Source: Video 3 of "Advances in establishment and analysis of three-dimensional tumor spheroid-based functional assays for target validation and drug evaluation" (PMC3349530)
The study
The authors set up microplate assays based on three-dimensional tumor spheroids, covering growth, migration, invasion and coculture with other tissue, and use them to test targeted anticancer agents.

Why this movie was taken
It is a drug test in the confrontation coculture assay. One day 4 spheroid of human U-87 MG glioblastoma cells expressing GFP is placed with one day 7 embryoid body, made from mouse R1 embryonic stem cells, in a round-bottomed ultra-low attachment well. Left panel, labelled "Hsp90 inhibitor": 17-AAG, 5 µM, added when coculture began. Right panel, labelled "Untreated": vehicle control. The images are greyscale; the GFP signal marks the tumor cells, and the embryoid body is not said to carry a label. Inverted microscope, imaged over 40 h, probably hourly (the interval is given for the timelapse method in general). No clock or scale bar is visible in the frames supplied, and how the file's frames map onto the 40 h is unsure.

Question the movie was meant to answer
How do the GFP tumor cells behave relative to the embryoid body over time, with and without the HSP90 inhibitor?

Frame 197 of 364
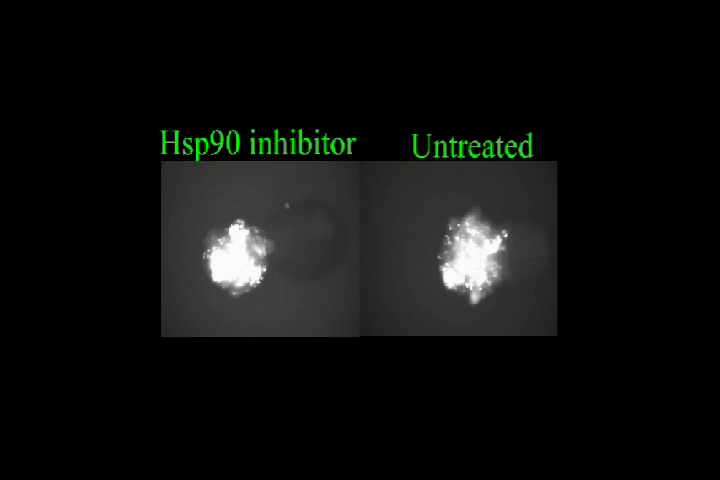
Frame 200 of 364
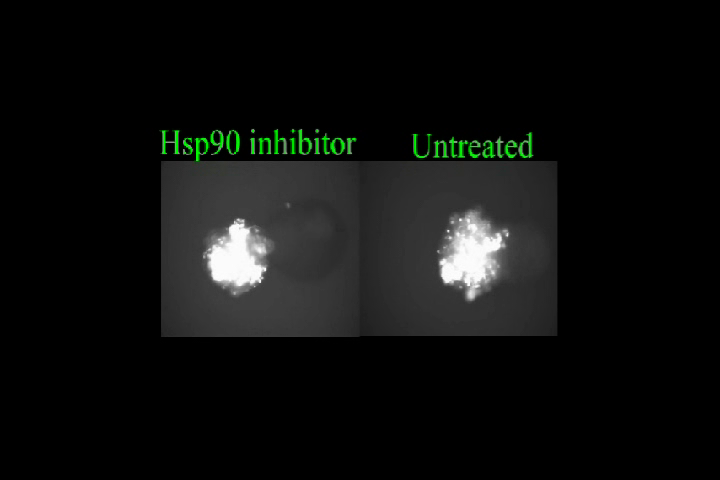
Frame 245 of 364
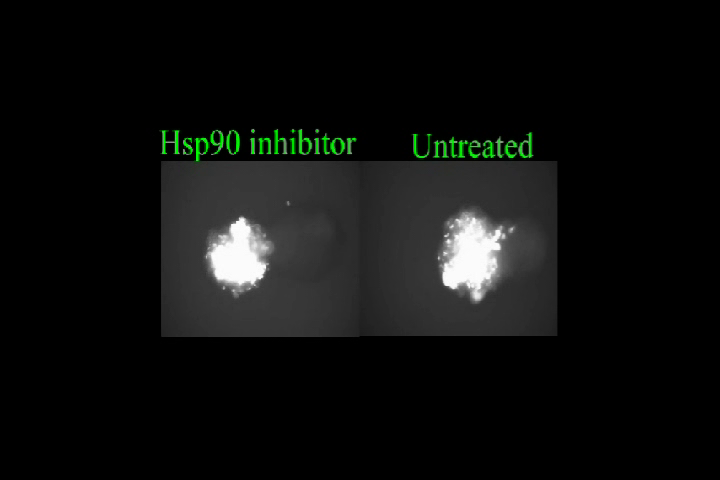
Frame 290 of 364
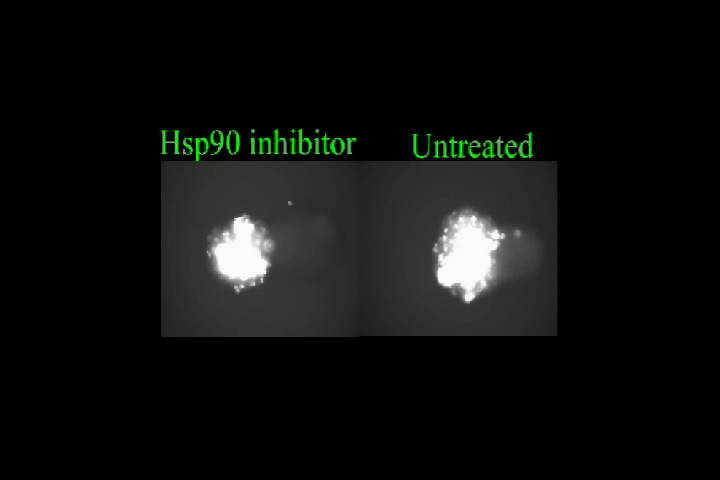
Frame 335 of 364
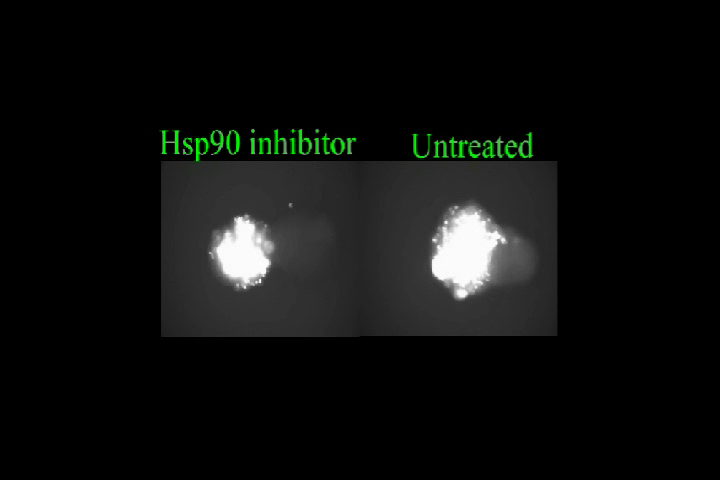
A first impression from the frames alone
A GFP leader separates, holds its place, then widens and dims as if sinking into the tissue. GFP points break from the arm (206-245), and the outermost stands alone by 258-290. It becomes rounder and dimmer, then a broad smudge by 309-335. Widening while dimming fits a cell leaving the focal plane better than simple bleaching, so this is the best single-cell candidate for entry in the movie. Death with slow GFP loss, or passive carriage behind the tissue, remains possible.

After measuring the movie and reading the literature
A lone tumor cell blurs on shifting tissue
In the one untreated co-culture, a single glowing spot, probably a glioblastoma cell, breaks from the tumor's leading arm and later spreads and dims while at first keeping its total light, so it most likely left the focal plane; the embryoid body was shifting at about the same time, and the movie cannot show whether the cell burrowed in, crawled round the surface or was carried.

This is one spot in one untreated well (1 of 1), and no z-stack or surface label exists, so where it went cannot be tested.

What is seen agrees with the first reader. A GFP point leaves the arm at the embryoid body's upper shoulder at frames 206-246, hops outward while rounding at 247-252, and stands alone. From about 298 it broadens and dims to a smudge visible until about 338-345. It did not hold its place in the field: it moved out about 12 pixels, then down with the tissue.

The reader's own test can be run for part of the period. Between 252-262 and 304-308 the peak falls 62% and the width grows from 5.0 to 7.8 pixels, while the integral falls 4% (18% with a curved background); a constant-width spot fits clearly worse. Injected spots are not falsely widened. Later integrals scatter from 1337 to 2427, and empty positions reach 2315, so late GFP loss is not excluded. Leaving focus, or scattering, is well supported over simple fading.

That does not show entry. A free-floating point outside tissue gives the same signature at frames 42-43: peak 95 to 36 at nearly constant integral.

There is also a confound. During 290-326 the embryoid body moves down 7-10 pixels while the spheroid's extents stay put, and the spot keeps its fractional depth of 0.11-0.15 below the upper edge. It is probably attached, and a roll could take it out of focus. But the timing does not favour this strongly. Width reaches half its change at 298 and the tissue edges at 306-308, step changes correlate negatively (rho -0.57), and width follows time (0.93) better than edge position (0.85). The spot also does not sharpen when the tissue partly returns after 326. I lowered passive carriage from 55% to 40%, against active entry 30%, surface crawling 20% and death 8%. No cause is established.

The source paper reports invasion towards the embryoid body and its block by 17-AAG, not this cell. The other movies cannot test it: S5 has no GFP, and S4 has no embryoid body by its caption. Single-cell glioma invasion of organoids is published, and PMC13059114 says that such pairs translate and rotate and need correction before tracking. The finding is an ordinary event with a useful caution: in this assay, blur should not be read as entry.

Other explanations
A. Active entry into the embryoid body (the reader's reading), about 30%. For: blurring starts slightly before the tissue shift and does not reverse; spheroid rims and tissue edge stay sharp; co-movement. Against: no depth data; a free-floating GFP point OUTSIDE tissue in the same panel gives the same signature at frames 42-43 (amplitude 95 to 36, FWHM 3.2 to 5.3, integral 1070 to 1170; 1 of 1 such points), so the signature does not place a cell inside tissue.
B. Crawling over the near or far surface, out of focus but outside, about 20%. For: the same timing, and earlier outward travel along the shoulder. Against: projected depth below the edge hardly changes at 290-325. Not separable from A here.
C. Death with GFP loss or leakage, about 8%. For: rounding at 247-252; lower linear-background integrals at 309-326. Against: integral kept to 304-308 while the peak falls 62%; constant width fits worse.
D. Display, compression or rising-glow artefact, about 2%. Against: constant background and injected widths recovered.

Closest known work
Nearest: PMC13059114 (passages read): glioblastoma cells invade neural and endodermal organoids; free-floating pairs undergo continuous translation and rotation that must be corrected before single cells are tracked. Same: non-brain host tissue and the confound found here. Differs: patient cells, multi-plane confocal, correction.
PMC11887666 (passages read): time-lapse of single-cell (amoeboid, mesenchymal) and collective glioblastoma invasion in cerebral organoid assembloids. Same: lone cells invading a cocultured body. Differs: host, cells, individual cells followed in the organoid.
PMC5602046 (passages read): detached single glioma cells and strands in astrocyte scaffolds and brain slices. Differs: substrate and lines.
PMC3349530 (source, passages read): same movie, invasion towards the embryoid body in general.
Left as new: only the description of this one U-87 MG leader and its blur beside a tissue shift. Checks found no report of it.

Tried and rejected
Simple fading at constant width: rejected. Widening made by rising tissue glow: rejected by injected spots. Whole-field refocus: not supported, although arm sharpness does drop at 278-287 (31 to 21), partly as its points merge. My first claim that the shift and the blur coincide exactly: withdrawn, blur leads slightly. Integral after about 316: not used, null positions give equally large values. Treated-panel dot as focus reference: tracker failed. Elliptical fits after 345 lock on to glow or arm. Whole-spheroid phase correlation dominated by shape change, so outline extents were used.

